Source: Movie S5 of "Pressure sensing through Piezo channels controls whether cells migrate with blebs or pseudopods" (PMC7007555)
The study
The authors use a "cell squasher", a plunger pressing on a thin agarose layer, to put defined uniaxial loads on Dictyostelium amoebae crawling between the agarose and glass towards a source of cyclic AMP. They examine how the cells move under load and how they sense it.

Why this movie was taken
It follows cells through the start of loading, to time any response. The cells are aggregation-competent Ax2 (the parental strain) under 0.5% agarose, expressing ABD120-GFP, a reporter for F-actin (green). The matching figure gives 2 frames per s and a load ramped over about 15 s to 400 Pa after the plunger first touches the agarose; these values are assumed to apply to this file. Single panel; the label "Load applied" marks frames under load. No clock is printed in the frames seen, and some frames are duplicates. Scale bar 10 µm.

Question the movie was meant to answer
Do the cell's projections, as seen with the F-actin reporter, differ before and after load is applied, and if so, how soon?

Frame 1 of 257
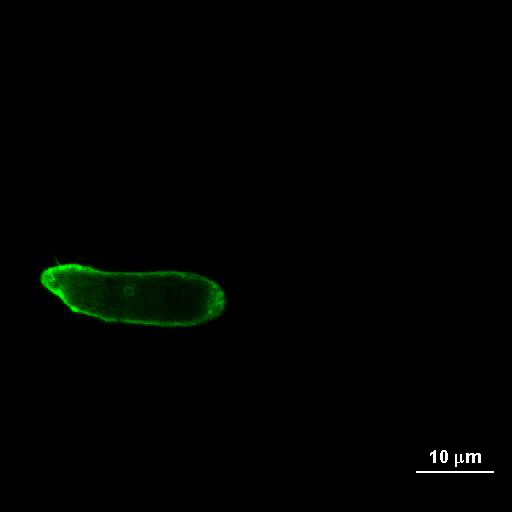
This aggregation-competent amoeba is polarised for chemotaxis and, with no load label, is still in its unloaded baseline state, confined only by soft agarose. Its motor is the actin cortex beneath the plasma membrane. In Dictyostelium, a front can advance by pseudopods, in which Arp2/3-driven actin polymerisation pushes the membrane, or by blebs, in which myosin-II contractility raises fluid pressure until membrane tears off the cortex and balloons out. ABD120-GFP separates them: a pseudopod stays filled with F-actin as it grows, whereas a new bleb has an almost bare membrane, leaves the old cortex behind as an F-actin arc, then rebuilds a cortex. The experiment asks whether squeezing shifts the cell between these modes, and how quickly.

The cell is about 24 µm long and 7 µm wide, with a continuous thin cortex along its flanks. A broad, grainy F-actin cap fills one rounded end, probably a pseudopodial front, while the opposite end is narrow, with the densest cortex and a fine thread like a retraction fibre, as expected of a contractile rear. Movement must confirm that direction. No bleb or abandoned cortical arc is evident. The faint internal ring, about 1 µm across, is probably an actin-coated vesicle, perhaps endocytic.

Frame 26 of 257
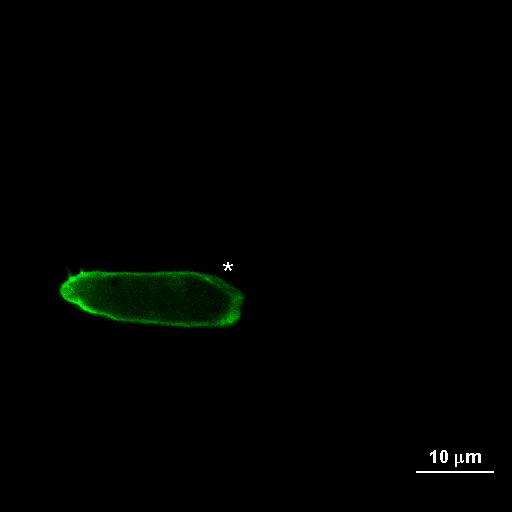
The still-unloaded cell crawls with its broad end leading and its rear keeping pace: both ends advance roughly 2.4 µm in about 7.5 s, taking 0.5 s for each distinct image and ignoring repeats. This confirms the polarity guessed earlier, and the narrow, actin-dense rear trailing thin fibres probably draws in by myosin-II contraction while adhesions release.

The front does not advance smoothly. The initial grainy cap gives way to a thin, rounded cortex, then a dim lobe appears beyond it within about 1 s, with the former edge persisting inside as an F-actin arc. That arc favours a bleb, with cortex rebuilding on the new membrane, but diffuse F-actin in the lobe leaves a pseudopod possible. By now the arc has faded and the front's lower part is F-actin-rich.

An asterisk, which appears to flag blebs in companion recordings, marks the upper shoulder, where a faint band lies outside an inner actin line, probably another small bleb. If so, blebbing already belongs to the baseline, and load must be judged by a change in its frequency or size.

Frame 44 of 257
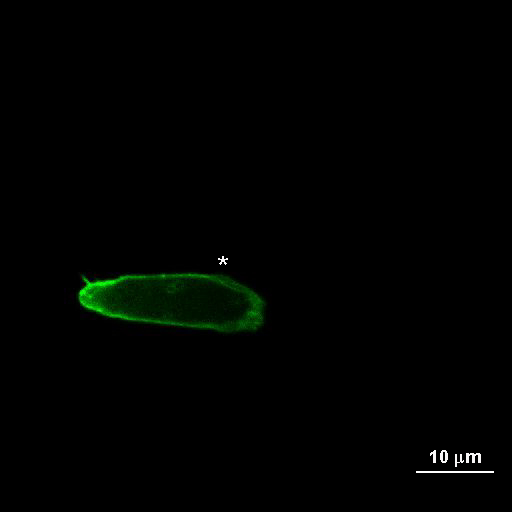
Still unloaded, the amoeba combines two kinds of protrusion. At the tip, the F-actin-rich patch extends as a grainy, irregular projection and then broadens across the front. Because F-actin fills it as it grows, it is best read as a pseudopod, probably driven by Arp2/3-dependent polymerisation.

On the upper shoulder, the earlier double line resolves into a single edge within a few seconds, as expected if the old cortex disassembles while a new one forms under the bleb membrane. By the end, a new dim band lies outside a persisting actin line on the same flank, where the asterisk reappears. It appears within about 0.5 s, which strengthens the bleb interpretation and suggests that cortical detachment recurs beside the pseudopod. A dim lobe at the lower front corner is ambiguous.

The front gains about 2.9 µm and the rear 2.4 µm in roughly 5.5 s, so retraction nearly matches protrusion, while one fibre trails from the rear.

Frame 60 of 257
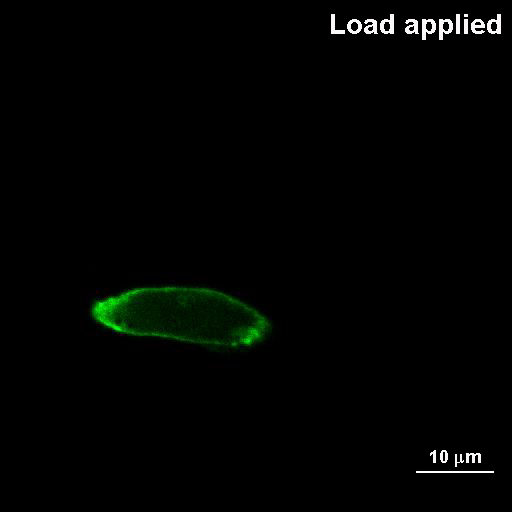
As load begins, the amoeba is probably moved with the agarose before its own motility changes. In the image where the label first appears it still sits and crawls as before; in the next, about 0.5 s later, its outline and internal vesicle have jumped sideways together by about 1.8 µm, far faster than its preceding crawl of about 0.3 µm/s. This fits passive displacement by the plunger.

Before that, the shoulder bleb matured: the inner actin line faded over roughly 3–4 s, leaving one continuous cortex, as expected when a scar disassembles and new cortex forms. The tip stayed grainy and F-actin-filled, still resembling a pseudopod.

Under load, the cell is about 1 µm shorter, the rear cap looks broader, its fibre is no longer visible, and F-actin forms bright clumps at the lower front. These could reflect early cortical reorganisation, but a focal shift under compression, suggested by a softer image, could mimic them. A faint haze outside the lower front cortex may be a nascent bleb or blurred membrane, so no switch in protrusion mode is established yet.

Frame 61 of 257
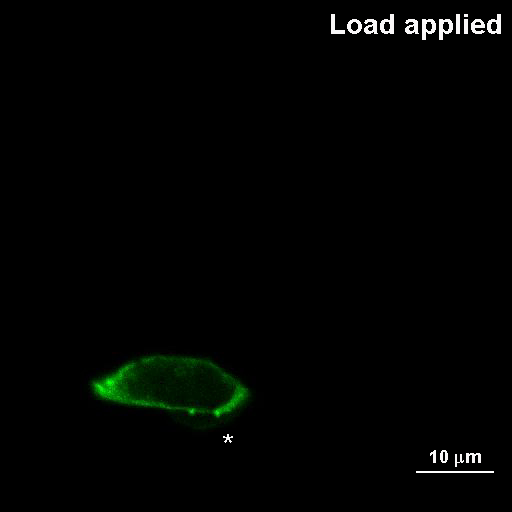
The amoeba is blebbing from its lower front flank almost as soon as load begins. A dim lobe about 7–8 µm wide and 2 µm deep bulges beyond a persisting thin F-actin line, with no bright rim. This fits membrane torn from the cortex and filled by cytosol before new cortex forms. The faint haze of the last note was probably its start, so it expanded mostly within about 0.5 s at the assumed rate, early in the load ramp. The two F-actin puncta on the old line may be cortical remnants or remaining attachments.

Meanwhile, cell and internal vesicle shift sideways together by about 9 µm, far too fast for crawling and probably passive movement with the agarose. The cell is about 2.5 µm shorter, and its front is narrowed to a thick F-actin band; contraction or a changed focal plane could contribute. Compression could have raised fluid pressure directly, before any signalled myosin response. Because blebs preceded load, one bleb cannot establish a switch in mode.

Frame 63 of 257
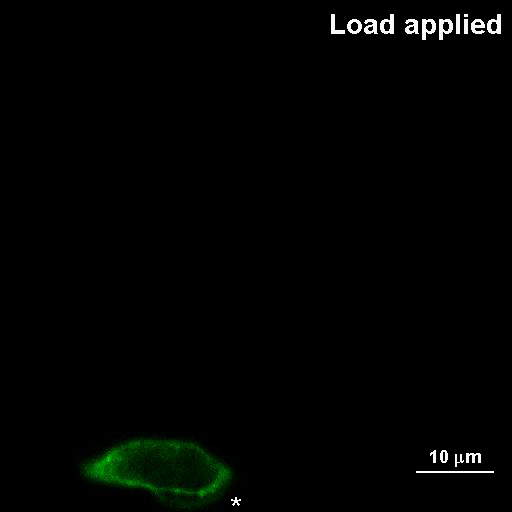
The bleb has nearly stopped enlarging while the cell is carried sideways. Within one image, about 0.5 s, the lobe goes only from about 1.8 to 2.2 µm deep, in the same place relative to the front, and still spans 7–8 µm. Its growth was therefore mostly a burst of a second or less, as expected when cytosol fills detached membrane until pressure and membrane tension balance.

The old cortex persists beneath it as a continuous F-actin line, with one punctum still distinct near the front and the other faded. The lobe's interior is brighter, most of all near its margin, while the old cortex is dimmer, perhaps the first actin reaching the bare membrane; but overall softening of the outline suggests a focal shift that could also explain this and the blurred rear cap.

The whole cell moves about 11 µm in that half second, far too fast for crawling and consistent with passive drag as the plunger settles, and it shortens by about another 1 µm. No second bleb or new F-actin-filled pseudopod appears.

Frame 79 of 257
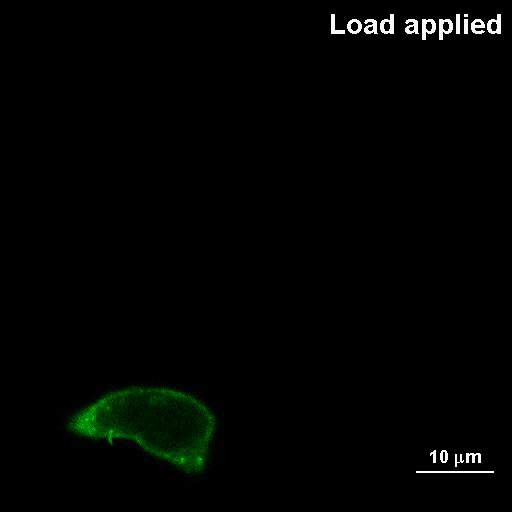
The amoeba has repaired or reabsorbed its load-onset bleb within about 5 s. The dim lobe and the F-actin line beneath it are gone, and a single continuous cortex bounds the lower front flank. Because that flank now bulges where the lobe was, the bleb was probably retained, with new cortex forming under its membrane while the old scar disassembled. The cell was mostly out of view for about 3 s of this interval, so neither the repair nor any other blebs can be followed.

At the lower front corner, grainy F-actin with two bright puncta now fills a blunt projection. When the whole cell comes back into view a diffuse F-actin arc still crosses the base of this corner, and it breaks up by the end. That makes a contracted remnant of a bleb plausible, although a small pseudopod remains possible. The rear keeps its dense F-actin cap, so polarity survives, and a 1.7 µm actin spike beside it may be a retraction fibre or filopodium.

The cell returns in even steps of about 4 µm per image, a steadiness that fits recentring of the stage better than gel recoil. It is now about 20 µm long, and no second bleb is clear.

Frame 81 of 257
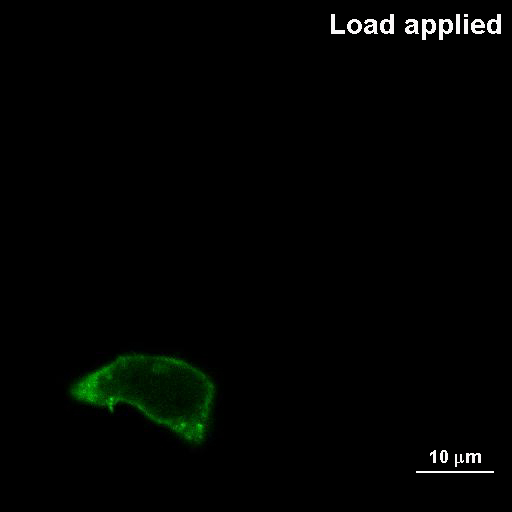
The amoeba shows no new bleb under load while F-actin still fills its lower front projection. Over about 0.5 s, the projection's tip moves roughly 0.4 µm farther beyond its two bright puncta, with grainy F-actin throughout and no dim lobe or abandoned cortical line. This modestly favours a small polymerisation-driven pseudopod over the bleb remnant considered earlier, although so small a gain in one image needs to persist to be convincing.

Toward the rear, the flank beside the actin spike indents by roughly 0.4 µm and the opposite shoulder becomes more angular, while the dense F-actin cap remains. The spike may mark a point where membrane stays tethered as the neighbouring cortex draws inward, probably through myosin-II contraction; uneven gel pressure could also do this.

Rear, front and puncta all shift sideways together by about 4 µm, the same step as before, so this is continued stage or passive movement. F-actin-rich protrusion evidently has not been abolished this early in loading.

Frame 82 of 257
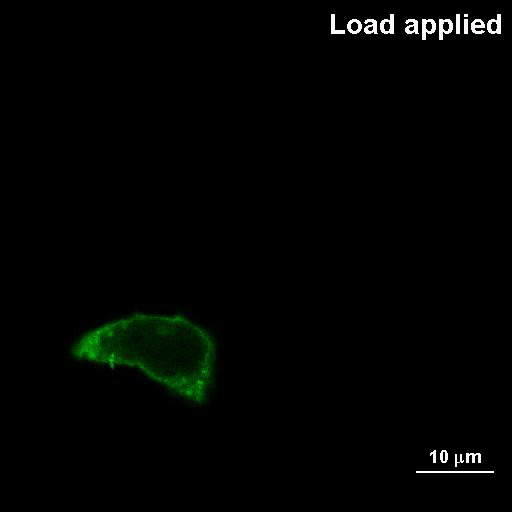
The amoeba is still in its lull in blebbing: no dim lobe or abandoned cortical line appears at the front or along either flank. The lower front projection stays F-actin-filled and becomes more pointed. Its tip gains at most 0.2–0.4 µm and its puncta rearrange, so actin is turning over there but pseudopod growth is still unproven.

The rear flank's indentation has largely filled out by about 0.5 µm, leaving a straighter edge beside the actin spike. This quick reversal weakens my earlier reading of sustained myosin-driven inward pull and fits a cortex yielding to changing gel or fluid pressure. On the opposite flank, the cortex flattens between two small F-actin points, perhaps places where it stays anchored to the membrane or gel.

The whole cell shifts sideways by about 5.5 µm in roughly 0.5 s, which is passive or stage movement, and motion during the scan could distort outlines at this scale. The dense rear actin cap persists, so polarity holds.

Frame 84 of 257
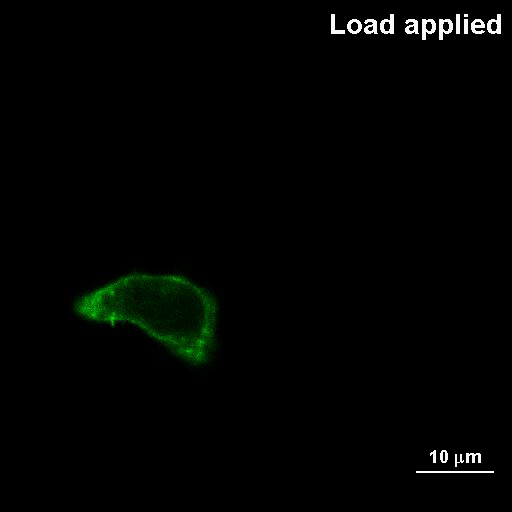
The amoeba may be starting a second bleb, this time across the broad front above the F-actin-filled corner, within about 0.5 s. A dim band about 1.3 µm deep and 5 µm long now lies outside a persisting F-actin line where the two edges nearly coincided before, as expected if membrane has come off its cortex and cytosol has entered the gap. The outer edge gains only a few tenths of a micrometre and the inner line sits slightly further in, so cortical recoil or contraction may contribute. Out-of-plane membrane could also look like this, so the band must grow or leave a scar to be convincing.

The lower projection stays actin-rich but is blunter and gains no length, so its earlier sharpening was not sustained pseudopod growth. The two small points on the opposite flank have smoothed out, weakening my idea of lasting anchors. The rear keeps its dense cap and spike, while the whole cell shifts another 5 µm passively, fast enough to distort its outline by several tenths of a micrometre.

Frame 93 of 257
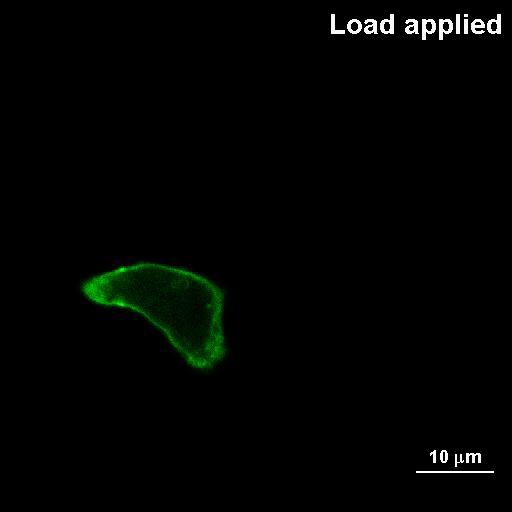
The amoeba is again extending its lower front, probably through a small bleb at the corner that had been actin-filled. Over about 1 s a dim rounded lobe, roughly 1–1.5 µm deep, appears beyond the F-actin puncta. About 2 s later F-actin edges the tip, as expected if bare membrane rebuilds a cortex. The focus changes abruptly at that last step, however, so the rim may partly reflect refocusing, and a pseudopod remains possible.

The broad front band in my last note fills with diffuse F-actin without bulging much further and then narrows into a single cortex along most of the front, leaving no convincing scar. It was probably tilted or out-of-focus membrane, although a shallow bleb that repaired cannot be excluded.

At the rear, the spike shortens to a punctum within about 1.5 s, consistent with retraction. The dense cap looks smoother at the end, but this comes with the refocus and cannot be read as a change in the rear itself. Large passive jumps have subsided after an initial shift of about 1 µm, so shape changes now report the cell's own activity better.

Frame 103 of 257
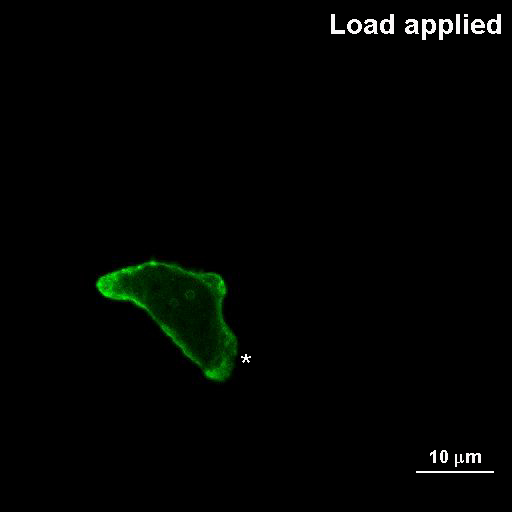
The amoeba is now blebbing at both corners of its front, around 12–13 s after load onset at the assumed rate and so still within the assumed load ramp. At the upper corner, a rounded lobe about 2 µm wide appears from one image to the next, with an F-actin line persisting at its base and a faint rim already present; by the end the base line is fading. In the same step an outer edge separates from an inner F-actin line at the lower corner. Over the next 1.5 s that lobe rounds outward and fills with grainy F-actin. This is probably another bleb, though a polymerisation-driven contribution is possible.

The whole cell also shifts by about 0.5–1 µm and changes shape unusually in the step when both lobes appear. A slip of the gel or a short break in the recording cannot be excluded, so their expansion time is uncertain.

The front between them hollows inward, so detachment is local, perhaps where the cortex is weakest or most curved. The rear, still actin-dense, advances about 1.9 µm over the interval, roughly half of it in that one step; the remainder suggests the cell is crawling again. Two blebs together suggest a shift towards blebbing, but baseline blebs keep this provisional.

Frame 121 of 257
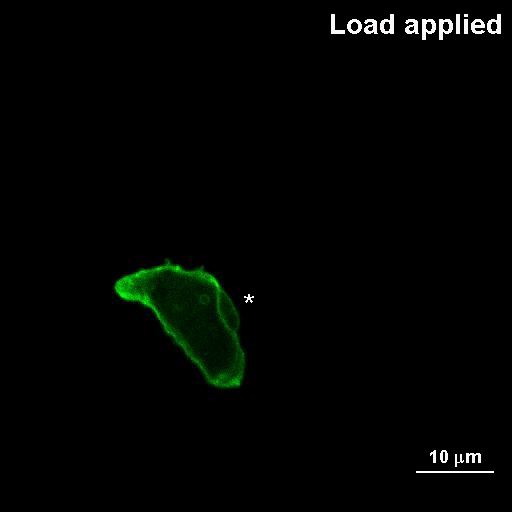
About 18–19 s into load at the assumed rate, the amoeba produces its clearest bleb so far, from the hollow between its front corners. Within about 0.5 s a dim, nearly actin-free lobe bulges beyond a bright, continuous F-actin line. About 1 s later it is about 6 µm long and 2 µm deep, with a thin new actin rim while the old cortex persists as a scar. A pseudopod would have filled with F-actin as it grew.

This corrects my guess that detachment favours weak or outwardly curved cortex: in other work, chemotaxing Dictyostelium preferentially bleb from concave regions, where membrane tension helps peel membrane from cortex (PMC5532237).

Earlier, the upper-corner bleb lost its base line over about 2–3 s and merged into the cortex, and a small lobe at the lower corner, probably another bleb, squared off. The actin-dense rear advances roughly 2 µm, so it is probably still contracting and feeding pressure forward. Repeated blebbing strengthens the case for a shift in mode.

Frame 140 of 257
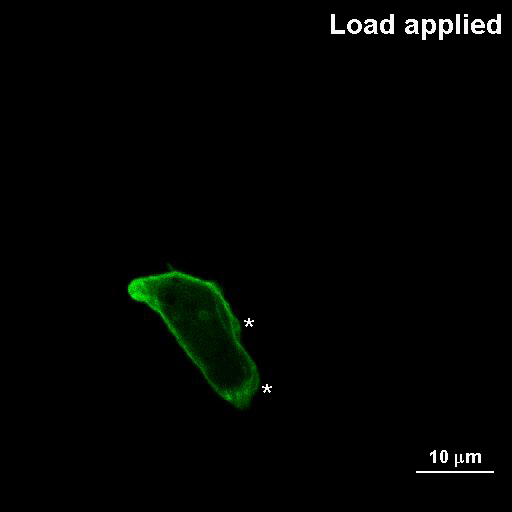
The amoeba is producing blebs in quick succession along its front, about 25 s into load at the assumed rate, while repairing the previous one. In the large bleb the rim brightens as the old cortex fades, and within about 3 s the rim is the stronger line, as expected when actin rebuilds under the new membrane and the scar disassembles. A trace of scar remains after about 6 s.

A dim lobe then bulges from the flank nearer the tip within about 1 s, leaving an inner F-actin line, and gains a rim over the next 1 s or so. By the end a small lobe appears at the repaired bleb's forward margin, beside the notch between the two bulges, which fits concavity favouring detachment. Another double edge at the front corner is probably a bleb.

The tip extends an F-actin-filled, grainy projection, probably a pseudopod, so blebbing goes on without abolishing polymerisation-driven protrusion. The dense rear rounds up and advances about 1.3–1.8 µm, consistent with continuing contraction.

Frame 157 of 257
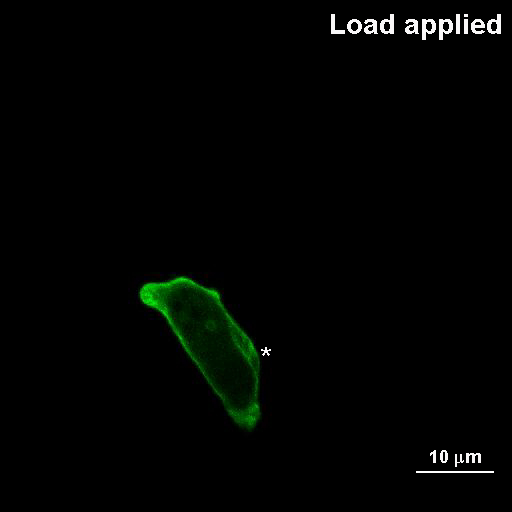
The amoeba is relaying blebs forward along one flank, each beginning near the edge of the last, about 30 s into load at the assumed rate. The small lobe beside the notch first fills with F-actin over about 1–2 s; then a new dim lobe opens at its forward margin within about 0.5 s and gains a rim over the next 1 s or so while the old cortex persists inside. About 4 s into the interval another dim band lies ahead of it, across the notch, and at the end the flank is nearly straight, with F-actin scars nested beneath it. This fits the idea that each bleb leaves a concave shoulder where membrane tension favours the next detachment.

The front corner's double edge merges into one cortex within about 2 s, as a repaired bleb should. The tip stays grainy and F-actin-filled as it extends, so a pseudopod still operates alongside the blebs.

The front gains about 2.7 µm and the actin-dense rear 1.3–1.6 µm, so the cell lengthens slightly. The fine fibre near the rear disappears, probably by retraction.

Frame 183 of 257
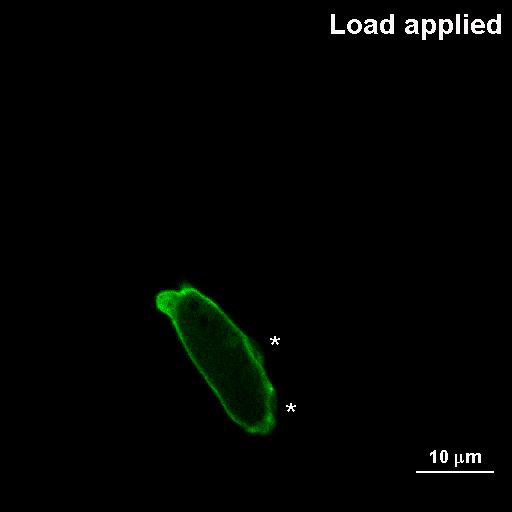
The amoeba keeps repairing old blebs and, about 37 s into load at the assumed rate, starts two new ones. Within 1 s, a small lobe at the rearward margin of the flank's nested scars joins the earlier blebs, so the relay I described is not strictly forward. A long dim band also opens toward the front, with its old cortex inside. Over about 3–5 s these F-actin scars fade into a single cortex.

The front then hollows between two actin-bright corners. In the last 0.5–1 s, a dim lobe fills that hollow outside a persisting F-actin line, again supporting concavity as a trigger, while another bulges from mid-flank.

The formerly grainy tip becomes a smooth, thin cortex within about 5 s, so pseudopod activity has probably waned, although the corners stay F-actin-rich. The actin-dense rear narrows into a knob and advances about 2 µm, against roughly 1.5–2 µm at the front, as expected if contraction sustains pressure. The actin-ringed vesicle fades to a diffuse patch, perhaps by uncoating or leaving focus.

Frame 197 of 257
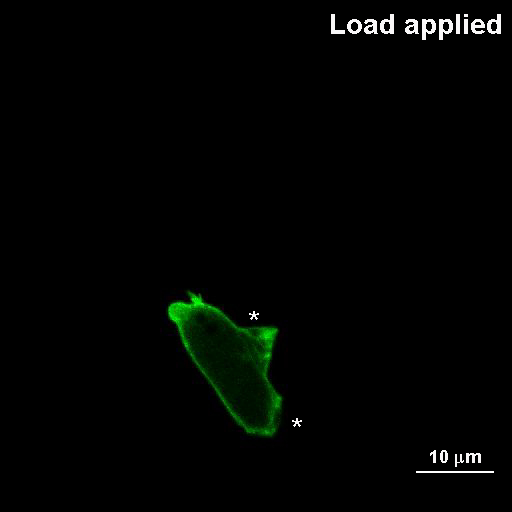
The amoeba now builds a side projection from blebs, about 42 s into load at the assumed rate. The mid-flank lobe deepens within about 0.5 s, and about 0.5 s later a second dim lobe opens at its rearward margin; over another 0.5 s they join under an actin rim while old F-actin lines persist beneath, as expected if cytosol pushes membrane off its cortex and actin then rebuilds. Over the next 2.5–3 s the projection becomes an angular wedge about 4 µm deep, with bright F-actin at its point. That later growth probably involves polymerisation, so a pseudopod may be emerging from the blebs; pressure stretching the new cortex between gel contacts could also shape it.

The front bleb gains a rim and loses its scar within about 3 s, and then a new dim lobe bulges from the front outside a persisting actin line.

The dense rear knob advances about 2 µm but the tip under 1 µm, so the cell shortens as cytosol probably moves sideways into the wedge. Spiky F-actin fibres sharpen beside the knob, probably retraction fibres. The waning of pseudopod activity I suggested may therefore have been local to the tip.

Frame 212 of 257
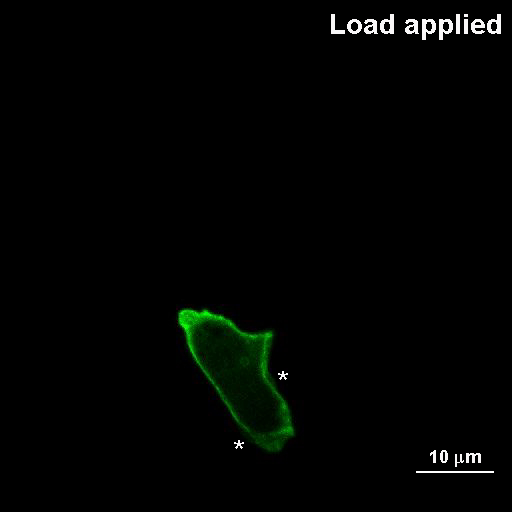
The amoeba repairs one set of blebs and launches another, about 46 s into load at the assumed rate. The front bleb gains an F-actin rim within about 0.5–1 s, and its old cortex fades by about 2.5 s, leaving a few puncta. A dim lobe then opens at the tip beyond a persisting actin line and reaches about 5 µm wide and 2 µm deep within roughly 2 s. Its diffuse F-actin leaves some polymerisation-driven contribution possible. At the end, a thin double edge beside the notch ahead of the wedge suggests another bleb at a concave site.

The wedge stops growing: its internal F-actin lines and bright patch fade and its point draws back about 0.7 µm. This weakens my suggestion of an emerging pseudopod; repaired blebs held angular by the gel fit better.

The actin-dense rear advances about 1.6 µm and its fibres shorten to stubs, consistent with continued contraction. An actin-ringed vesicle appears near the wedge, either new or the earlier one returning to focus.

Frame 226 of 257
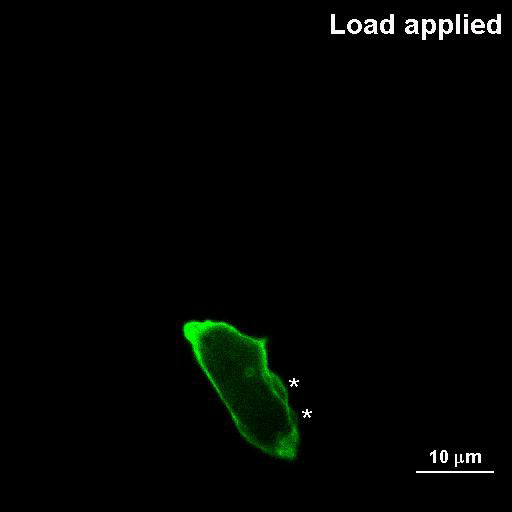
The amoeba, about 50 s into load at the assumed rate, relays blebs forward from the concave notch ahead of its wedge. A shallow lobe opens there within about 0.5 s and enlarges over about 3 s, gaining an F-actin rim while old cortical lines stay nested inside. Another dim band then appears just ahead of it along the same flank, as expected if each bleb's shoulder favours the next detachment. This firms up the notch bleb suspected earlier.

On the opposite flank near the tip, a small bleb keeps a visible cortical line and loses it within about 4 s. The tip bleb repairs in about 2 s, then grainy F-actin gathers at the front corner and fills a blunt advance, probably a small pseudopod, so polymerisation still contributes.

The wedge's point draws in by about 1 µm as the rear advances roughly 1.7 µm and the tip 1–2 µm, consistent with continued contraction. The rear's final brightening comes with a one-step rise of about a quarter across the whole cell, so it does not prove local actin accumulation.

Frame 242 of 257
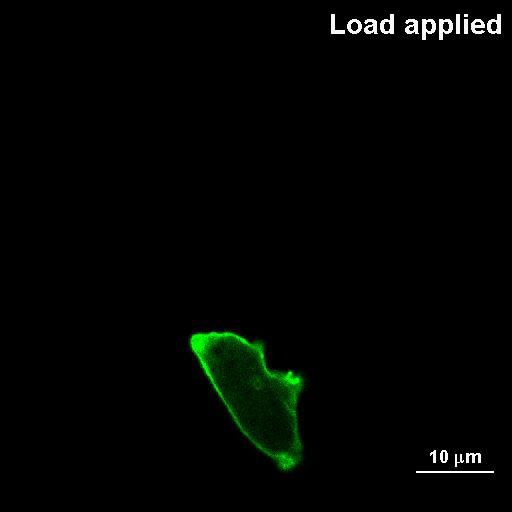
The amoeba, about 55 s into load at the assumed rate, turns its notch bleb into an actin-rich side projection. A dim lobe bulges at the lobe's rearward margin within about 0.5–1 s, so relaying here is not only forward as I wrote. The projection gains roughly 1.5 µm in the first 1.5 s, as expected of cytosol under pressure. Over the next 3 s or so it gains only about 1.3 µm more while F-actin fills its corner and sharpens into bright puncta, so polymerisation may be taking over, though cortical repair and pulling inward around a gel contact could look similar. The nested scars fade to a faint remnant, and the older wedge blunts.

The band ahead on the flank merges into one cortex. Inside the tip, a bright F-actin patch opens into a small ring and dims, perhaps an endocytic cup or coated vesicle. A small actin-filled knob then stands out at the tip in the last 0.5–1 s, probably a pseudopod, but the whole cell sharpens at the same step, so its sudden emergence may be partly a focus change.

The actin-dense rear advances about 1.8 µm and the tip about 1.1 µm, so contraction probably still sustains pressure, and blebbing and polymerisation continue together.

